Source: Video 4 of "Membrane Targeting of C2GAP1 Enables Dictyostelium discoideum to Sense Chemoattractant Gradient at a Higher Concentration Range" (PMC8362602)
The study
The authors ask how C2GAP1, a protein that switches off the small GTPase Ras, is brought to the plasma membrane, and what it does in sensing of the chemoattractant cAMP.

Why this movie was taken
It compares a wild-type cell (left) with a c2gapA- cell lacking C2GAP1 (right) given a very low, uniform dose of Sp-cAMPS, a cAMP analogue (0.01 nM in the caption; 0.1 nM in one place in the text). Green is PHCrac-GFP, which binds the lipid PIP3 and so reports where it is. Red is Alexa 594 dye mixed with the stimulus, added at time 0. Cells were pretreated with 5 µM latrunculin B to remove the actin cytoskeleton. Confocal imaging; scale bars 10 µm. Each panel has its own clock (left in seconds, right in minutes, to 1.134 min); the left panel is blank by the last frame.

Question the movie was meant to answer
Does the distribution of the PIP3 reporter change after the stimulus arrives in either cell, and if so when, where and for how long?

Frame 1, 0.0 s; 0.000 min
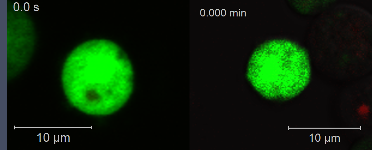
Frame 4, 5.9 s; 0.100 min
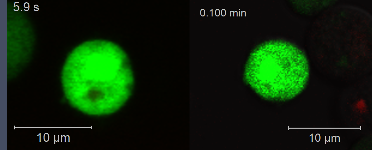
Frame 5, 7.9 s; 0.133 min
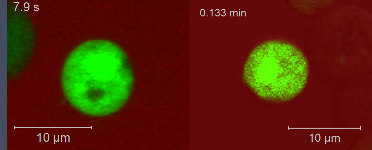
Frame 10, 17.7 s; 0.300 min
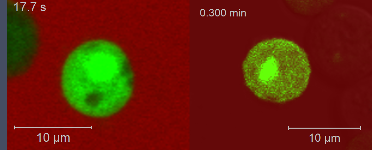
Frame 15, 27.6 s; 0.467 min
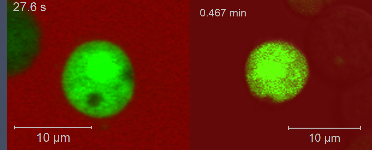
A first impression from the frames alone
A trace dose gives the cell lacking C2GAP1 a large, fast PIP3 burst that looks all-or-none. Frames: PHCrac-GFP starts leaving the cytosol by 9.8 s. A rim around the whole perimeter appears at 11.8 s, is clearest at 13.8 s with about 60% of cytosolic signal gone, and has vanished by 20-22 s. Known: receptor occupancy at 0.01-0.1 nM should be very low, and weak stimuli usually give small or slow responses. The notes record similar timing and depletion for a wild-type cell given 10 µM in the companion movie. Inference: losing C2GAP1 may let a few receptors trigger an excitable, stereotyped burst, rather than simply raising gain. An effective dose higher than labelled, or a response to addition, is not excluded.

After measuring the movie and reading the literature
Trace signal triggers full-size burst in mutant
One amoeba lacking a Ras brake answered an extremely weak dose of attractant with a brief membrane signal about as deep as that of two cells given a million-fold higher dose; the paper already shows this response, and whether it is all-or-none has not been tested.

What was not tested comes first. No file here holds single-cell amplitudes over a dose series, a dye-only control or a Ras reporter, so all-or-none firing is untested.

The burst itself is real, in 1 of 1 mutant cell at the trace dose. Within one frame of the dye, the PIP3 reporter begins to leave the cytosol. It forms a rim round 96% of the perimeter and is mostly back within fifteen to twenty seconds. Non-nuclear cytosol falls to 0.38 of baseline six seconds after the dye, with 2% noise. The one wild-type cell forms no rim; a dip of up to 4% cannot be separated from bleaching. The same measurement finds the known bursts at 10 uM, in 2 of 2 cells: 0.31 in wild type and 0.36 in the mutant. Near-equal depth holds over nine nucleus-excluding ROIs, but not when the clipped nucleus is included. Timing differs: six seconds in the trace-dose mutant and two in the 10 uM mutant, each uncertain by a frame.

Artefact is unlikely: the rim is continuous, the signal recovers and the neighbours hold still. Fluid addition is unlikely, since latrunculin is reported to block the shear response and about 92% of mutant cells are silent at 0.001 nM. A ten-fold dose error is possible, as the paper gives both 0.1 and 0.01 nM.

The paper already reports the event. Fig. 3A shows this cell, Fig. 3B the means and Fig. 3C the responder fractions; Fig. 4 adds better chemotaxis at low doses. The authors conclude that sensitivity is raised and suggest higher basal Ras.

They leave one comparison unmade: the mutant's mean first peak reads about 1.27 at 0.01 nM and 1.25 at 10 uM, while responders rise from about 8% to 85% over one decade. A lowered threshold would give this; PMC6432713 describes such excitability and links basal Ras to distance from threshold. Other readings count against it. The wild-type mean at 0.01 nM has a small bump with small error bars, more like a graded response than one cell in eight firing fully. The mutant peak comes later at the low dose, and wild type peaks higher than the mutant at 10 uM. A steep smooth response or saturating reporter fits at least as well.

Two cautions: Fig. 3A's time labels disagree with the dye in the movie, and the plotted means are much smaller than these cells' cytosolic changes.

Verdict: observation confirmed and published; threshold reading undecided, and slightly disfavoured.

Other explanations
1. Smooth gain increase, with a steep dose response already at plateau or a saturating reporter: about 50%. For: similar peaks, slower low-dose peak, small WT bump. Against: nothing decisive; no amplitude is plotted between 0.01 nM and 10 uM.
2. Effective dose above label (dilution error, carry-over, cell-derived cAMP): about 14%. For: text says 0.1 nM, legends 0.01 nM; red is display-limited. Against: WT silence, dose-ordered fractions, caffeine in the medium (established to suppress cAMP release).
3. Response to fluid addition: about 4%. Against: latrunculin-treated cells are reported not to respond to shear, and about 92% of mutant cells are silent at 0.001 nM. No dye-only control shown.
4. Spontaneous burst at the moment of addition: about 2%. Against: onset within one frame of dye; >85% of mutant cells respond.
5. Focus, bleaching or display artefact: under 2%. Against: continuous rim, recovery, stable neighbours, robust to ROI.

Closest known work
Nearest: PMC8362602 (source, opened): same cell, same burst, same sensitivity claim. Left as new: only the unmade comparison of peak size across dose, and the untested threshold reading.
PMC9630474 (opened; review by two of the authors): restates raised sensitivity and basal Ras in c2gapA- and CAPRI-deficient cells; passages read do not state all-or-none.
PMC6432713 (opened in passages): lists stimulation-induced all-or-none PIP3 excitation as known, and models higher basal Ras-GTP as a smaller distance to threshold; spontaneous waves, no C2GAP1.
PMC13163001 (opened in passages): C2GAP1 binds Galpha2 and its loss enhances G-protein activation, a gain mechanism upstream of Ras; passages read concern gradients of 100 nM and 10 uM.
PMC8415421 (opened in passages): latrunculin abolishes the shear response, not the chemoattractant response.
Not available to open: PMC5703269 (Xu 2017), PMC3928814 (Takeda 2012).

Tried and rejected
Whole-cell green total as a depletion measure: falls only about 30%, affected by nuclear clipping and the rim. Cell swelling (+17% area): seen with the rim in all three responders, likely edge effect. Neighbours as extra responders: too dim or off-frame. Sub-threshold WT dip in the movie: up to 4%, not separable from bleaching. Dose from red: display-limited. Matching the plotted mean with an interior ROI: failed for all 12 tried. Two guessed PMC ids opened unrelated papers and were discarded. Videos 1, 2 (C2GAP1 itself) and 5 (chemotaxis) not opened.

